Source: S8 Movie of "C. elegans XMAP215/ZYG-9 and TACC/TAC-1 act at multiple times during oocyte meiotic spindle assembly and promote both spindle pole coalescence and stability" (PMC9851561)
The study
The authors film oocytes inside whole, immobilised C. elegans worms by spinning disk confocal microscopy. They use fast-acting temperature-sensitive alleles, normal at 15°C and inactivated at 26°C, to test when the microtubule regulators ZYG-9 and TAC-1 are needed in meiotic division.

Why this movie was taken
It follows one tac-1(or455ts) oocyte through meiosis I, moved from 15°C to 26°C at the multipolar stage, before a bipolar spindle would form. GFP::TBB-2 (β-tubulin, teal) marks microtubules; mCherry::H2B (histone, magenta) marks chromosomes. It is a single-panel 3D Imaris view. Part of the movie rotates the volume to show the early microtubule structure around the chromosomes, so not every frame is a new time point. An orange sphere is an added label for the upshift, not part of the cell. Z-stacks (1 µm steps, 20 µm deep) were taken every 10 s; playback is 10 frames per second. No clock is visible in the two frames seen; their scale bar is 1 µm.

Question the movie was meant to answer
How are microtubules and chromosomes arranged in this oocyte before and after the temperature upshift?

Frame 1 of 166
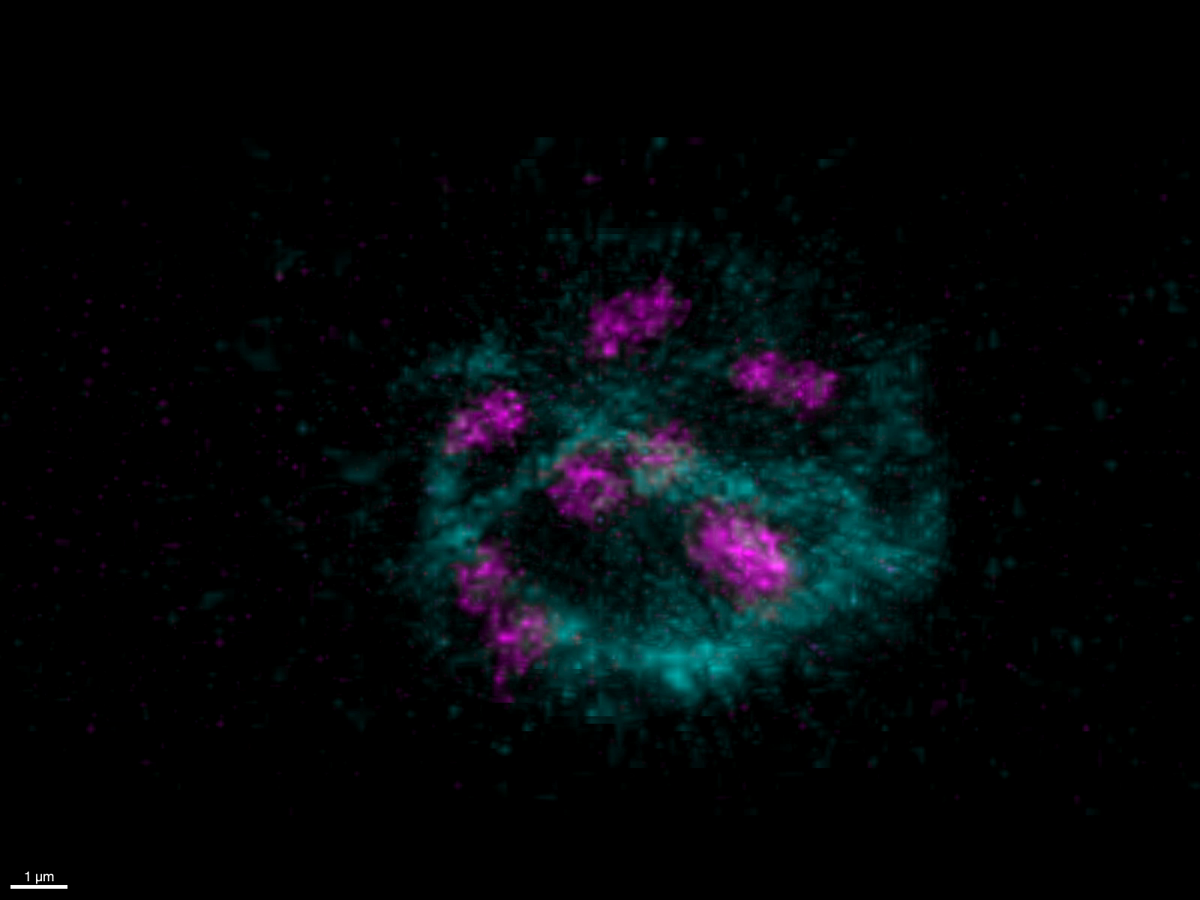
This oocyte is beginning to assemble a meiosis I spindle without centrosomes. A C. elegans oocyte carries six bivalents, each a pair of homologous chromosomes held together by a crossover. In earlier work on normal oocytes, nuclear envelope breakdown is followed by a microtubule network or cage at the edge of the former nucleus. Its microtubules then gather into several small poles that coalesce into two, while the bivalents align between them. TAC-1 (TACC family) partners with ZYG-9, an XMAP215-family microtubule regulator. Inactivating TAC-1 at the multipolar stage will test whether the oocyte still needs it to turn a multipolar array into a bipolar one.

At this point GFP::TBB-2 outlines a hollow, uneven shell about 9 µm across, with a darker interior and no focused poles, which fits the early cage. The mCherry::H2B bodies are spread around it, many beside microtubule bundles, and have not congressed. Several are two-lobed, as bivalents are; pairing the adjacent lobes gives about six, though overlap in this projection makes the count tentative. The upshift label is absent, so the oocyte is probably still at 15°C with TAC-1 working. This is the arrangement before the test, although a temperature-sensitive protein may be slightly impaired even then.

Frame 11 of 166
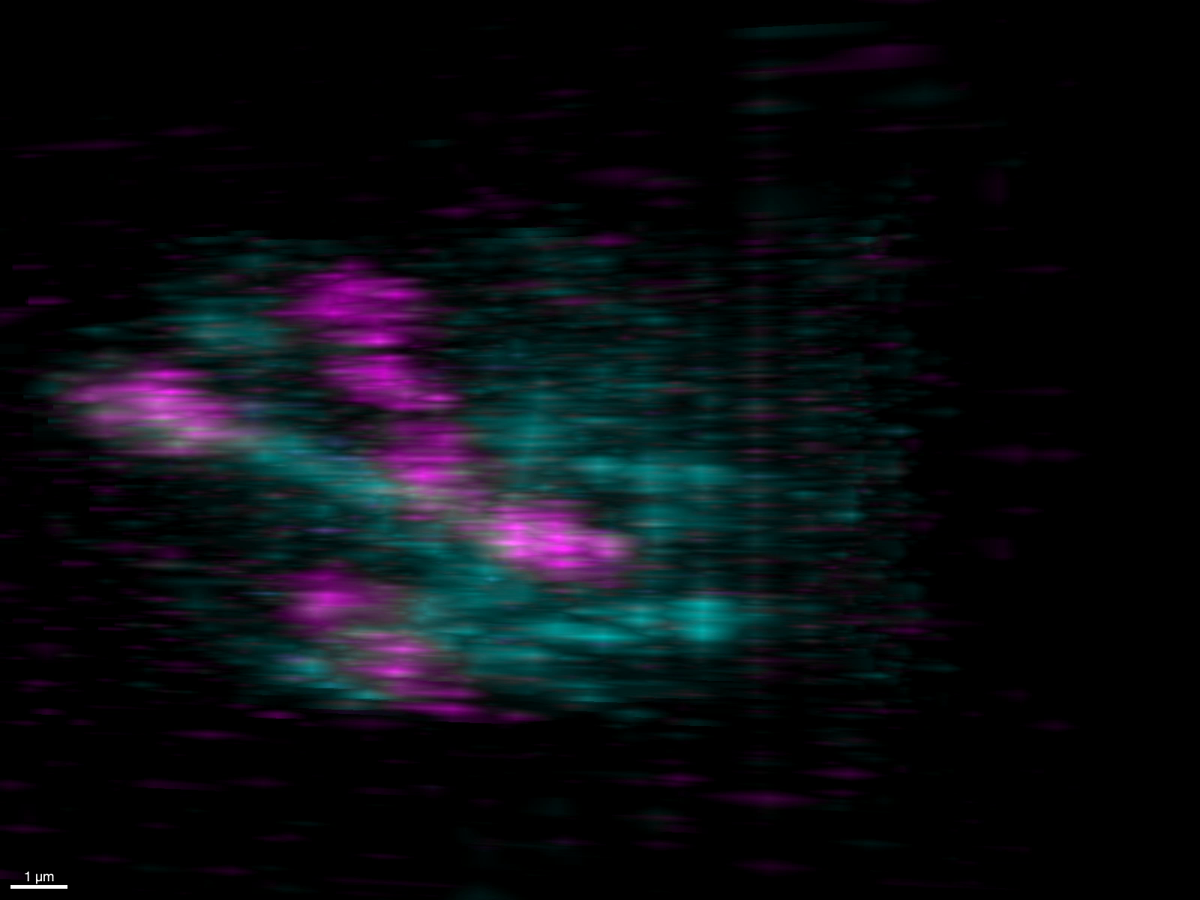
The oocyte itself shows no resolvable change here: the same chromosomes shift together as the volume turns toward a side view, so this is still the early, pre-congression arrangement. The turn firms up the tentative count of six bivalents, because the two central lobes stay together, as do the two lower ones, while four other bodies remain separate.

The bivalents are also spread through depth, so their scatter is not a projection effect. Those that now seem to form a row were apart in the first view, so they are not a metaphase plate. A GFP::TBB-2 bundle runs from the outlying bivalent toward the central one, and other microtubules spread beyond the chromosomes without forming two opposed poles. Bundles passing close to bivalents could later help gather them, though contact is unproven. The streaky elongation is axial blur, not spindle lengthening. With no upshift label yet, nothing here tests TAC-1 loss.

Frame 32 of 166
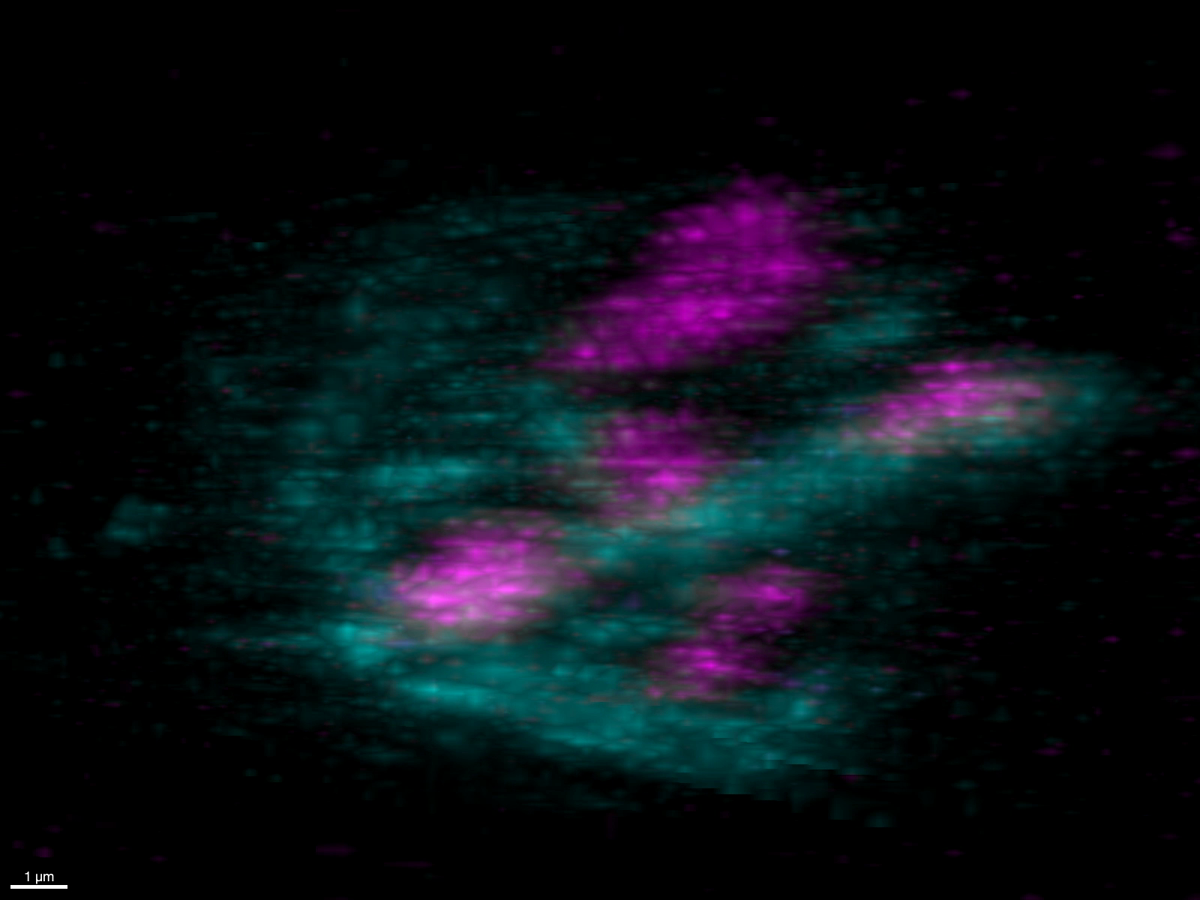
The oocyte still shows no change that must reflect elapsed time: its bivalents keep their relationships as the view swings behind the cage and on to the opposite oblique side. Six mCherry::H2B bodies separate clearly from behind, in the mirror image of the opening arrangement and including the two-lobed central one, so the count of six bivalents now looks secure. The merged upper mass is therefore two bivalents overlapping in projection, not chromosomes clustering or congressing.

The turn does refine the cage. GFP::TBB-2 is dense along one side and sparse around those two upper bivalents, and a broad bundle runs from an outlying bivalent past the central one, remaining distinct from both oblique sides. The "hollow shell" described earlier is thus better seen as an uneven cage with at least one tract probably crossing its interior, though axial blur leaves its exact depth uncertain. In other work, knocking down TAC-1 or ZYG-9 lets some cage bundles pass among the bivalents instead of staying at the periphery [PMC7328010]. The tract may therefore mean that the mutant TAC-1 is slightly weak already, although a control cage from this study also has an occasional strand inside. No gathering of bivalents or organisation of two poles is visible, and the upshift label remains absent.

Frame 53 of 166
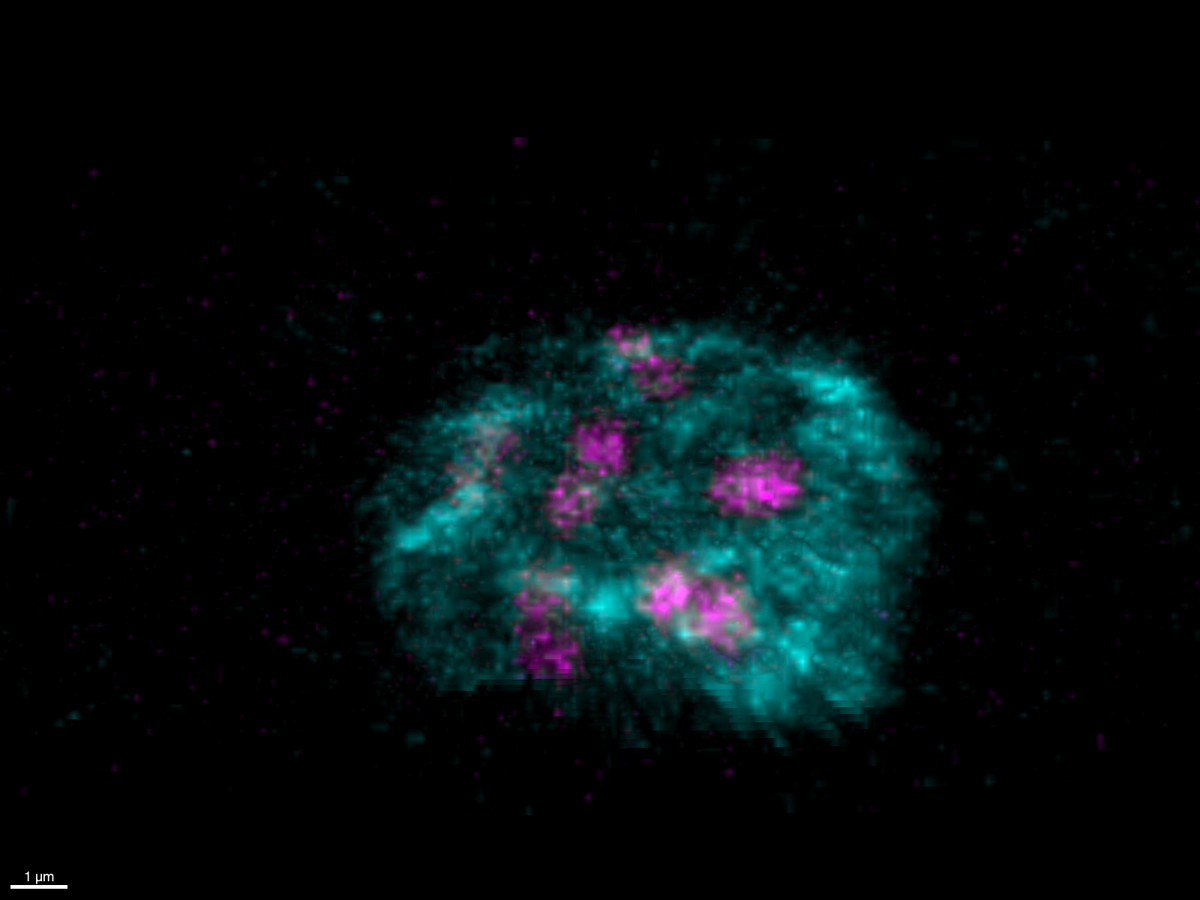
The oocyte still holds its six bivalents apart inside a microtubule cage, with no congression and no pair of opposed poles, but the cage itself is now changing. The turning view first comes back to the opening face-on arrangement, so everything up to there was a single moment. About five successive time points follow, some 50 s if each is a 10 s step. The bivalents keep broadly the same neighbours, and several show two mCherry::H2B lobes, including the bright one, as expected for paired homologues.

GFP::TBB-2 at first forms a rim around a darker interior, and bundles cross that interior, one of them reaching the bright bivalent, although attachment remains unproven. Over the later time points the interior fills: tubulin there rises from about half the level at the rim to nearly match it, and dense patches appear along the rim and between the two lowest bivalents. Microtubules are probably multiplying inside the cage and starting to gather into several foci, though bundles overlapping or seen end-on would look similar.

The array and its bivalents also change apparent size together from step to step, which is a change of view and not contraction. The upshift label is still absent, so TAC-1 loss remains untested.

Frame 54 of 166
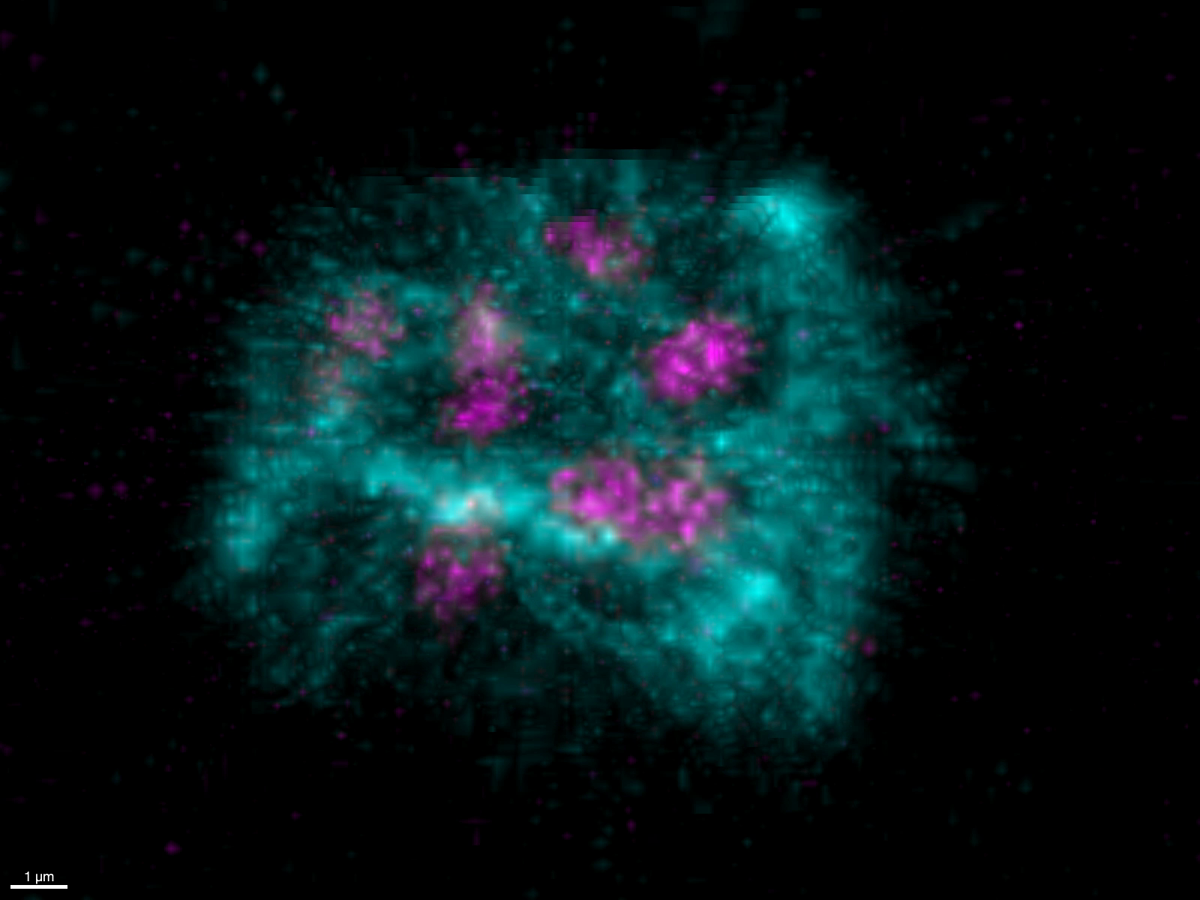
The oocyte is still in the uncongressed cage stage one step, probably 10 s, later: six bivalents keep the same neighbours, and GFP::TBB-2 shows no two opposed poles. Most bivalents lie farther apart, but they look larger themselves by about the same quarter, so I would not read this as the cage expanding or the chromosomes spreading.

The microtubules near the two lowest bivalents are now clearer. The bright patch between them, which I raised as a possible focus, overlies a long bundle that runs from the cage edge along the flank of the bright bivalent, and also the second lobe of the lower bivalent. That fits microtubules passing beside chromosomes, a common arrangement in C. elegans oocytes, though contact is unproven. Other dense patches at the rim could be early foci or overlapping bundles. The upshift label is still absent, so none of this can be attributed to TAC-1 loss.

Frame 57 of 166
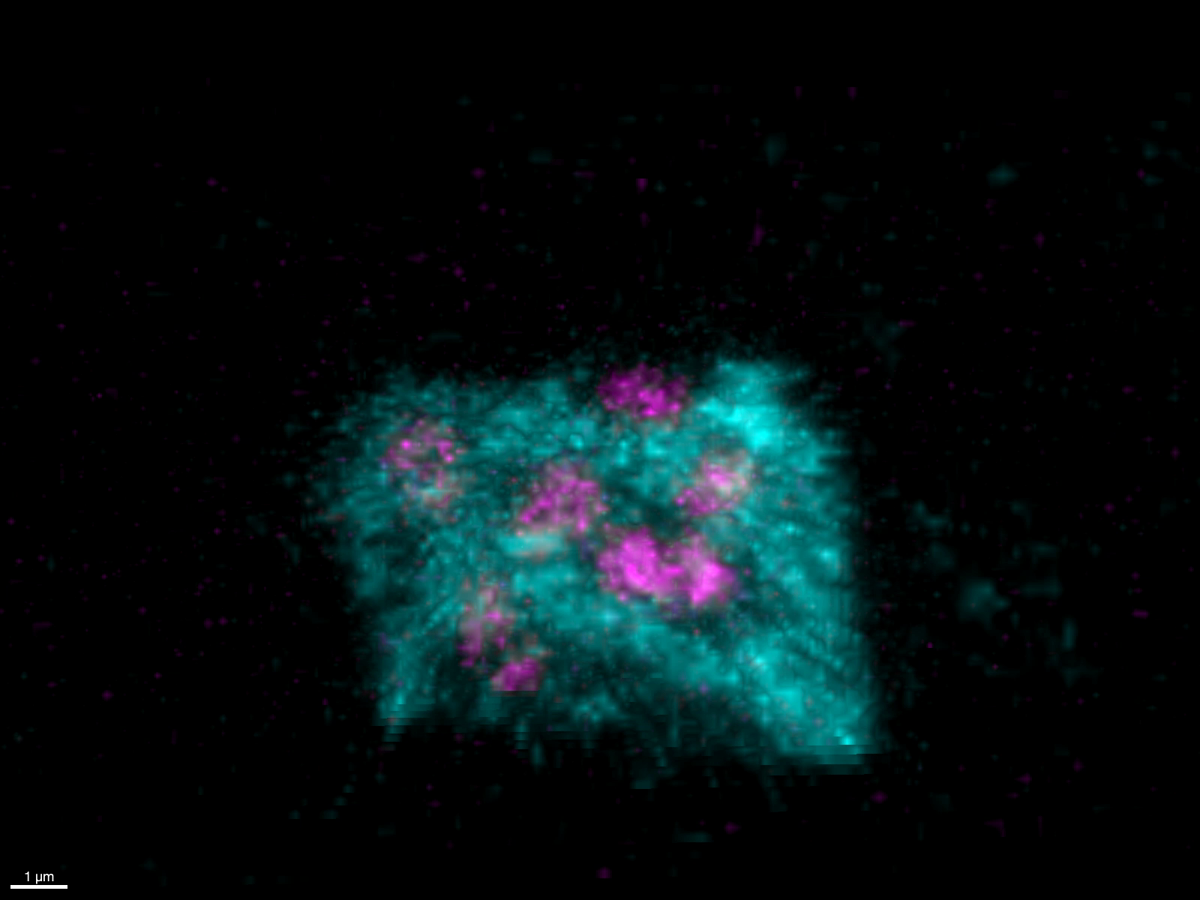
The oocyte now seems to be drawing its bivalents inward while the open cage becomes a filled-in microtubule array with dense corners. Neighbours shift unequally: the central bivalent turns and moves toward the bright two-lobed one, and the uppermost bivalent also approaches it. These are real time points, about 30 s in all if each frame is a 10 s step. The whole array also looks smaller at the last step, but so do the bivalents, so that shrinkage is probably a view or scale change, and straight cut edges suggest the volume is clipped.

GFP::TBB-2 first forms dense tracts flanking the bivalents, then fills much of the interior, until it is as dense there as at the rim. Crosslinking and motor-driven sliding of microtubules probably power this gathering. Dense corners persist without two opposed poles, so the array may be nearing the multipolar stage. With no upshift label, TAC-1 is probably still active.

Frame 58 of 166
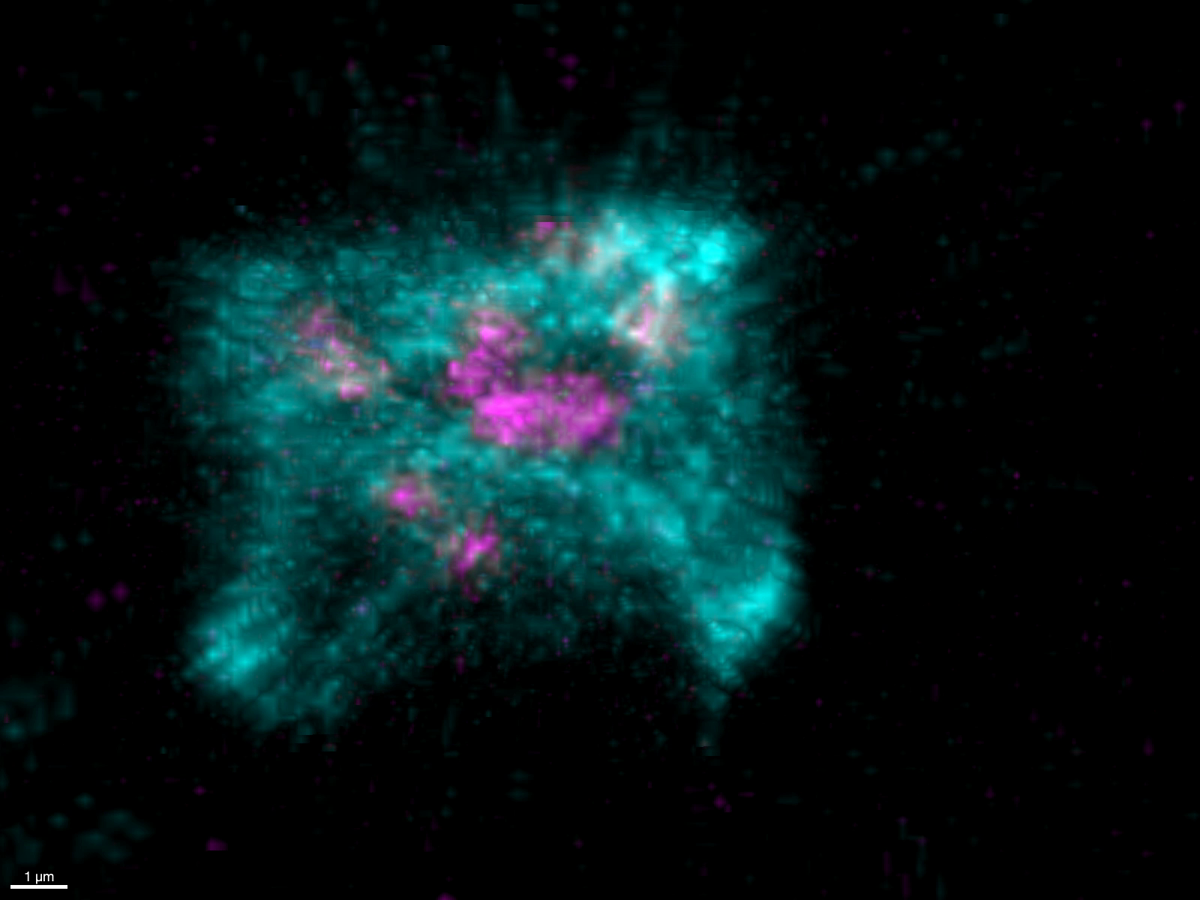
The oocyte now appears to be in the multipolar stage, gathering its microtubules into several separate foci. GFP::TBB-2 is concentrated in three corners of the array, with sparser microtubules between them and a broad tract linking the lower-right corner to the chromosomes. Crosslinkers and minus-end-directed motors probably gather bundles into such poles, which would later have to coalesce into two. The lower-left focus may only seem new, because that edge was cut off before.

All six bivalents move together by almost 3 µm, so most of the displacement is drift or a change of view, not congression. Beyond that shared shift, the bright bivalent closes by roughly half a micrometre on the central one until they touch in projection. The top bivalent dims against a straight edge, so it is probably clipped, not decondensing.

The array again spans about 11 µm and the bivalents look larger with it, so its apparent size here says little about contraction. With no upshift label, TAC-1 is probably still active.

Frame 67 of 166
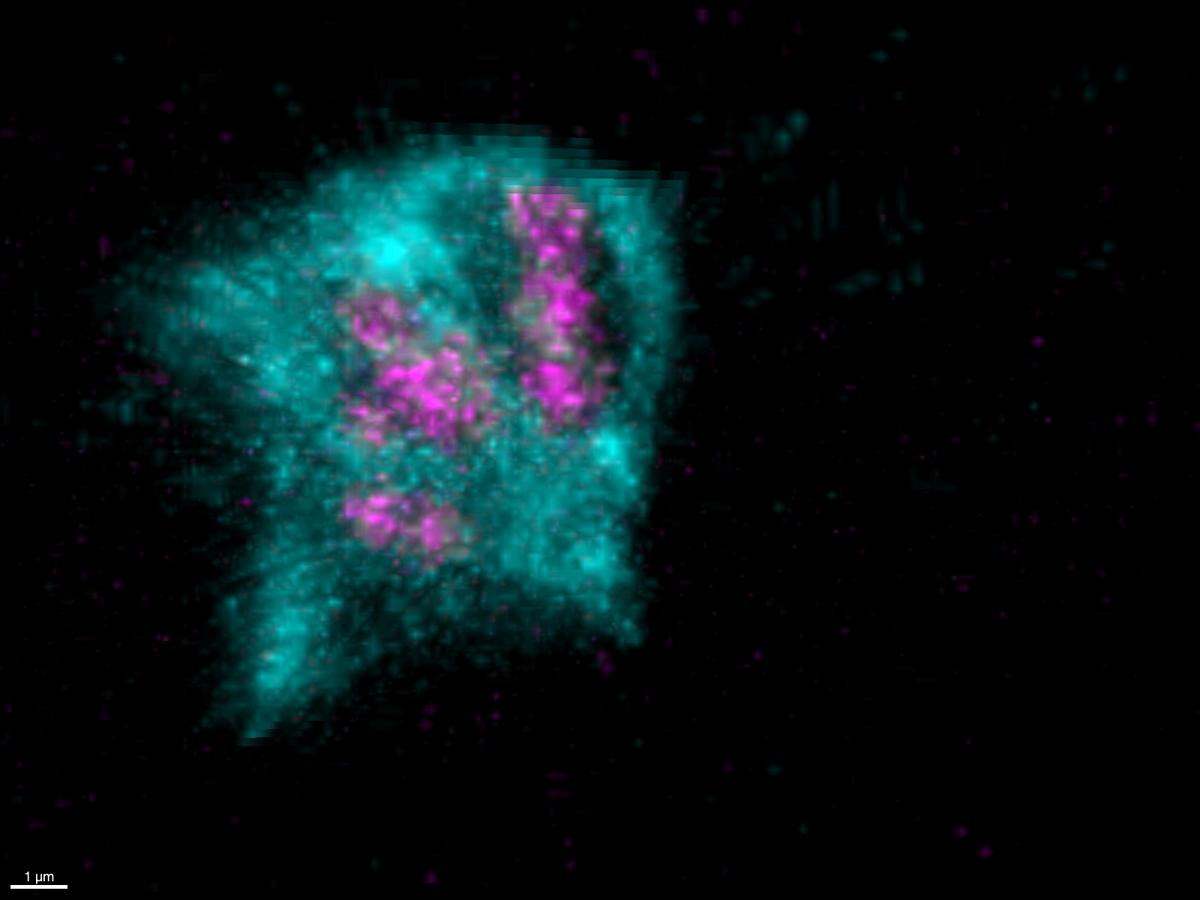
The oocyte remains multipolar, with several microtubule foci being remodelled and no two of them dominating. The dense GFP::TBB-2 corner beside the upper and right-hand bivalents gives way to a bundle running between them. The current array instead has a tapered lower-left projection and a bright patch near the left bivalent group. Bundles probably regroup through crosslinking and motor-driven sliding, but turning of the array could also reposition or hide foci.

The bivalents may be gathering, though not yet into a metaphase plate. The left one approaches the central one and stays close, and the bright one now overlaps their group. The bright and lower bivalents, however, merge and then separate, as expected for projection during tilting. The upper and right-hand bivalents form a column flanked by microtubules, but their centres are barely closer than before.

The bright–central contact I reported earlier loosened within about 30 s, so it was not stable clustering. The upshift label is still absent, so this persistent multipolarity cannot be attributed to TAC-1 loss.

